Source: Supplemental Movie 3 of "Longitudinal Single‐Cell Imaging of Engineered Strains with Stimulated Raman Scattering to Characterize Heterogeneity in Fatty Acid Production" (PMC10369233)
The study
The authors image Escherichia coli engineered to make free fatty acids, using label-free stimulated Raman scattering (SRS) microscopy to measure fatty acid in single cells, and ask how production relates to cell growth.

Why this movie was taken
SRS settings gentle enough for live time-lapse were too coarse for segmenting single cells, so growth was filmed by phase contrast and fatty acid measured once by SRS at the end. The strain is AbTE*-FV50, which expresses a mutant Acinetobacter baylyi thioesterase plus fadR and vhb50, induced with IPTG. Cells grow on an agarose pad of M9 minimal medium with 2% glucose at 31 °C. Single panel, 100× objective, no fluorescent marker; cells look dark. One frame every 20 min; the printed clock, read as hours:minutes, runs from 00:00 to 17:20. No scale bar is visible. The supplement lists the movie under Figure S15a, but Figure S17a seems to be meant; similar movies show other microcolonies of this strain.

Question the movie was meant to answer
How do individual cells of this strain grow and divide over time, and is their growth related to their fatty acid content at the end?

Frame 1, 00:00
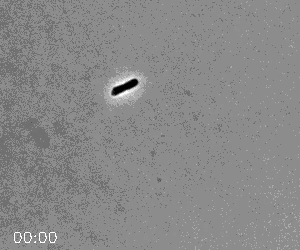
A single founder cell of *E. coli* sits alone on the agarose, so every cell that later grows from it should be a close relative sharing the same plasmids and medium. A rod like this normally elongates by inserting new wall and membrane along its sides, copies its chromosome, then assembles an FtsZ ring at midcell and splits in two. Membrane growth needs acyl chains carried on acyl carrier protein. In this strain the thioesterase cuts some of those chains loose as free fatty acids, FadR is known to raise expression of fatty acid synthesis genes and repress breakdown, and the *vhb50* product, a bacterial haemoglobin, probably helps oxygen supply. Production could therefore compete with growth for carbon, reducing power and membrane precursors, or free fatty acids could stress the envelope. The experiment asks whether sister lineages differ in growth, and whether that tracks their final fatty acid content.

For now the founder is an intact, dense rod, roughly four times longer than wide. It is slightly narrower at midcell than on either side, by about a seventh of its width, which suggests that a septum is already forming and the cell is late in its cycle. Its uniform darkness reflects dry mass, not fatty acid content. One frame cannot tell whether it is already growing or still adapting to the pad.

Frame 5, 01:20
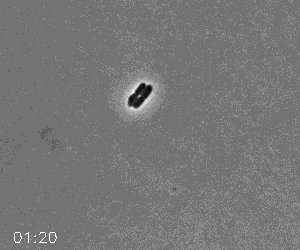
The founder completed its first division within 20 minutes, as its slight midcell waist suggested. By 00:20 the two daughters have folded at the new poles and lie side by side. In other work *E. coli* daughters on agar slide alongside each other after the first division, and this depends on how strongly the cells hold to the surface beneath them (PMC2818839); here the daughters probably pivot after separation, then stay together through surface adhesion and confinement under the pad.

Both sisters then elongate steadily with little change in width, as expected for sidewall insertion. They lengthen about 1.5-fold from 00:20 to 01:20, nearly reaching the founder's length, which suggests a length-doubling time of roughly 95 minutes and little or no lag on the pad. Now one sister is clearly notched at midcell and the other slightly indented, so FtsZ-driven septation is probably under way in both; the movie cannot show whether the septa have closed. The sisters remain similar in length, with no clear growth divergence yet.

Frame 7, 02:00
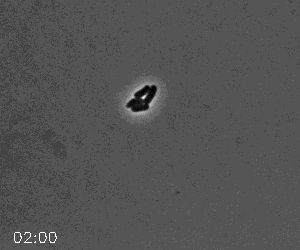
Both sisters have finished septation, giving four granddaughters by 01:40, so the indentations seen at 01:20 were true division sites. Both divided within the same 20-minute window. With the founder dividing before 00:20, this puts the cell cycle at roughly 60 to 100 minutes, broadly consistent with the earlier growth estimate. Fatty acid production has not blocked division here.

Once separate, the cells no longer share a stiff wall and can swing at their new poles. The lower pair is already angled away from the upper pair at 01:40, and by 02:00 a gap has opened between the two upper cells. Probably elongation pushes the cells against one another while adhesion and pad friction resist sliding, so the row buckles at the fresh division sites.

All four seem to keep elongating, to perhaps 1.3 times half their mothers' length. One upper cell looks slightly longer, but overlapping ends blur its limits, so lineage divergence is not established.

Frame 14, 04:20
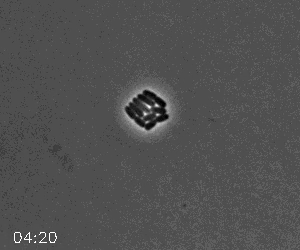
Division timing has now split: the two upper cells have separated by 02:40, while the two lower ones are still unconstricted or only faintly waisted then, become pinched across the middle by 03:00 and are clearly apart by 03:20, giving eight cells. If the founder's daughters each split across midcell while side by side, each upper cell's sister lies in the lower pair. The offset, of about one or two frames, is therefore probably between sisters, rather than between the founder's two lineages. Slightly unequal division or pole age could contribute; fatty acid differences are possible but unmeasured here.

Fresh division sites again act as hinges. The split upper cells kink apart, then between 03:20 and 03:40 the protruding pair swings down against its relatives, making a compact, largely parallel patch. Elongation forces, adhesion and pad confinement probably drive this together.

By 04:20 a lower outer cell has divided, beginning another generation. Some edge cells, including one from the early-dividing upper group, look notched but not clearly separated, so early division in one generation need not predict it in the next.

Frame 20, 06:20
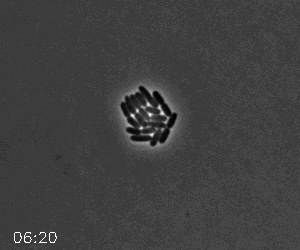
The microcolony keeps growing, a little more slowly than in its first two hours, and its divisions are no longer in step. Its outline doubles in two hours, the area filled by cells rises about 1.8-fold because gaps open between them, and nine clearly separate cells plus a few notched ones become 19. That puts the doubling time near 120 to 140 minutes, against about 95 at the start. Product burden, adaptation to the pad or local depletion could contribute; the movie cannot separate them.

The notched cell on the upper edge separates by about 05:00, confirming that septum. One right-edge cell splits by 05:40, and another cell above it elongates and separates only by 06:20, while the longest cell at the top still looks undivided. This spread could come from unequal birth sizes or noisy growth and division control; any link to fatty acid remains untested.

Growth also breaks the parallel patch into small aligned groups at different angles. Lower and right-edge cells swing round to lie along the colony margin, probably because elongating neighbours push from within while adhesion and the pad hold them. The paler interior cells may reflect phase-contrast shading under crowding, so they do not indicate lower mass or different fatty acid content.

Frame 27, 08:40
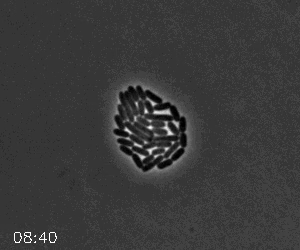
The lineage keeps multiplying at about the pace of the previous two hours: 19 cells become nearly 40 in 140 minutes, while the colony outline, gaps included, grows slightly more than twofold and the area filled by cells a little less than twofold. The doubling time is therefore near 130 to 150 minutes, and the modest slowing since the first generations has not clearly deepened.

Divisions remain staggered: a lower-edge cell separates by 06:40, a right-edge cell by 07:20, and a lower-right cell is notched at 08:20 and apart by 08:40. A long interior cell shows no clear septum, though crowding may hide one.

Elongation also reshapes the colony. Right-side edge cells line up end to end along the margin, and one daughter there becomes enclosed behind the newer rim by 08:20. The rim probably buckles outward under pressure from within, leaving cell-free pockets of pad, with no sign of cell loss. Upper-left cells stay packed side by side.

Near the centre, where the tips of elongating cells meet head-on, a small spot darker than any single interior cell appears by about 07:40 and persists. It probably marks one tip riding over another, an early sign that pressure is pushing a cell end out of the plane.

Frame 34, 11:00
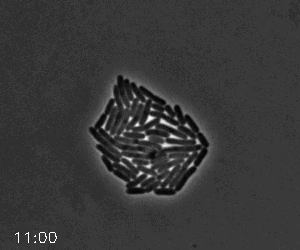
The microcolony keeps its recent pace: the outline again doubles in 140 minutes, so growth has not clearly slowed further. Many cells now look longer than at 08:40, suggesting that elongation has run ahead of division, perhaps because many were newly divided then. Septation continues unevenly, with a right-rim cell separating by 10:20 and an upper-left edge cell by 11:00.

The colony is probably leaving the single plane. The small dark spot where cell tips met near the centre enlarges by about 09:20 and persists, with blurred, overlapping cells beside it by 10:40. In other *E. coli* colonies under agarose, growth pressure makes the first cells escape into a second layer close to the colony centre (PMC4208374); debris or a damaged cell could also explain the spot. Overlap would complicate matching these cells to their final SRS signal.

The upper-left packet folds into two angled groups by 10:00, probably along division sites, while lengthwise-aligned cells push the right rim into a point.

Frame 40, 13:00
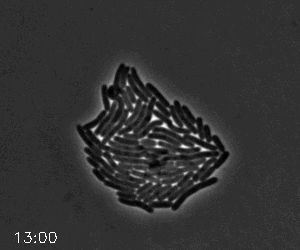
The microcolony's spread now slows clearly, and its cells behave more differently from one another. Its outline expands only about 1.5-fold in two hours, where the earlier pace would have given about 1.8-fold. In other *E. coli* colonies under agarose the covered area also grows more slowly once cells enter a second layer (PMC4208374), so cells leaving the plane may hide part of the growth here; slower elongation could contribute too. A lower-right rim cell, already long, lengthens about 1.7-fold without a clear septum, its free end peeling outward, so division is probably delayed while wall growth continues. Meanwhile the upper-right rim breaks up into short cells, as septation proceeds there.

One short, pale cell near the centre does not elongate while equally crowded neighbours do. Crowding alone therefore explains its paleness poorly; growth arrest or envelope damage is possible, but its fatty acid content is unknown.

Compressed rods in the upper interior bend into S-shapes. Dark overlaps spread at the centre, strengthening the case for cells leaving the plane over a single piece of debris. A dark body also emerges near the upper-left edge from about 12:20 and is round by 12:40, either a cell tipping upright or a swollen one.

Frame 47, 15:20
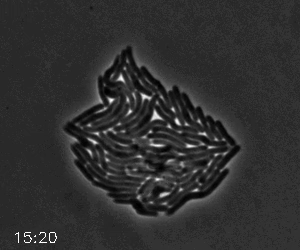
The microcolony now grows upward as well as outward. Its outline expands only about 1.3-fold in 140 minutes, slower again, but stacked cells hide part of the growth, so this is not a direct measure of slower biomass gain. A second overlap appears in the lower interior around 14:00 and becomes a dark, disordered patch by 15:20, while the central one persists. Continued elongation against rim adhesion and the pad probably forces cells out of plane there. Nutrient or oxygen limits could also slow growth.

The round body at the upper left gives way to strongly curved, overlapping rods, favouring a tilted cell over a swollen one. The long lower-right rim cell still lengthens about 1.4-fold while it buckles and folds back toward the colony; its bends may mark septa, but no separation is clear.

The short, pale central cell never elongates and now fades: its contrast falls steadily until its outline is hard to see by 15:20, while the rods just above it stay dark. This fits a cell losing dry mass through a damaged envelope better than simple arrest, although being pushed out of focus could look similar. In other fatty-acid-producing *E. coli*, many cells lose membrane integrity (PMC3549993), but nothing here links this cell's fading to its fatty acid content.

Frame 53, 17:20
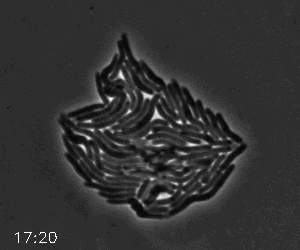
The microcolony is now growing much more slowly: its outline expands only about 1.1-fold in two hours, compared with about 1.3-fold in the previous 140 minutes. Stacking still hides some growth, as the central dark spots join into a band and overlap thickens at the left margin. But several cell-free pockets stay open, and the long lower-right rim cell, which faces open pad, lengthens only about 1.1-fold after 1.4-fold in the previous interval, so a real slowdown in elongation looks more likely than at 15:20 and crowding alone is a poor explanation. Substrate or oxygen limitation, acetate from excess glucose, ageing of the pad or fatty acid burden could all contribute.

The remaining elongation still moves cells: the upper tip pushes outward, the left-margin groups close up, and the lower rim cells meet to seal a gap. The long lower-right cell stays bent against the colony. The pale central cell can no longer be made out; only a grey haze remains between its neighbours, so it has probably lost its contents or been covered, and its final state cannot be read.

Since growth rate changed over the lineage's history, relating it to final fatty acid depends on the time window chosen. The movie supplies the growth differences; only endpoint SRS can test the link.

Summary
One *E. coli* founder grew into a crowded, partly stacked microcolony while growth slowed and cells became less alike. Cells elongate and divide at midcell; in this strain, fatty acid release could compete with growth for carbon and acyl chains. The founder divided by 00:20 and its daughters divided together by 01:40, but the next divisions spread over 02:40 to 03:20, and timing stayed staggered. The doubling time was about 95 minutes in the first two hours and roughly 120 to 150 minutes afterwards, with 19 cells at 06:20 becoming nearly 40 at 08:40.

Each fresh division site acted as a hinge, so elongation under adhesion and pad confinement folded the lineage into aligned groups. A dark spot where cell tips met near the centre by about 07:40, and blurred overlaps around it from 09:20, suggest cells were forced out of plane. By 13:00 many cells were long or bent. Outline expansion fell from twofold (08:40 to 11:00, 140 minutes) to 1.5-fold (11:00 to 13:00), 1.3-fold (13:00 to 15:20) and 1.1-fold (15:20 to 17:20). Stacking hides some growth, but a rim cell facing open pad slowed too. Another microcolony of this strain, with many open gaps, slowed over the same hours, so real slowing is likely.

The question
The movie answers this partly. It shows how individuals grow and divide: near-synchronous division at 01:40, staggered division by 03:20, and by 13:00 a rim cell elongating without visible division while a pale central cell did not grow and later faded. Close relatives on one pad therefore differ, although local conditions and crowding differ too. After about 09:20, overlap makes many lineages hard to follow.

It does not show whether growth relates to fatty acid content. Phase darkness is not a fatty acid signal, and no SRS image is included. The last frame (17:20) provides positions to match with SRS, least reliably in stacked regions. Even a match would be a correlation from one colony.

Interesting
1. Cells lengthened as the colony slowed: most are short at 08:40, and many rim cells are about twice as long by 17:20. Slower-growing *E. coli* on poorer nutrients are usually smaller (PMC3723540), so division may be specifically delayed by envelope stress, DNA damage or compression. Loosely packed cells in the other microcolony of this strain lengthened over the same hours, so compression is probably not required. The lengthening is fairly certain, although hidden septa could exaggerate it; the cause is a guess. Test with membrane and DNA stains, FtsZ and SOS reporters, and uninduced or inactive-thioesterase controls.

2. One short, pale central cell did not elongate from about 11:00 while its neighbours grew, then lost contrast from about 14:00 until it could not be made out after 15:20. It may have leaked or lysed, or been pushed out of focus. Loss of membrane integrity is known in other fatty-acid-producing *E. coli* (PMC3549993), but the reason here is unknown. Test with propidium iodide, a membrane-potential dye, z-stacks and SRS of such cells.

3. Overlap began centrally, then appeared in the lower interior by about 14:00. Central onset and slower spreading after it match *E. coli* colonies under agarose, where growth pressure drives the move into a second layer (PMC4208374). Stacking is likely; its mechanism is less certain. Test with z-stacks, varied agarose stiffness and adhesion mutants.

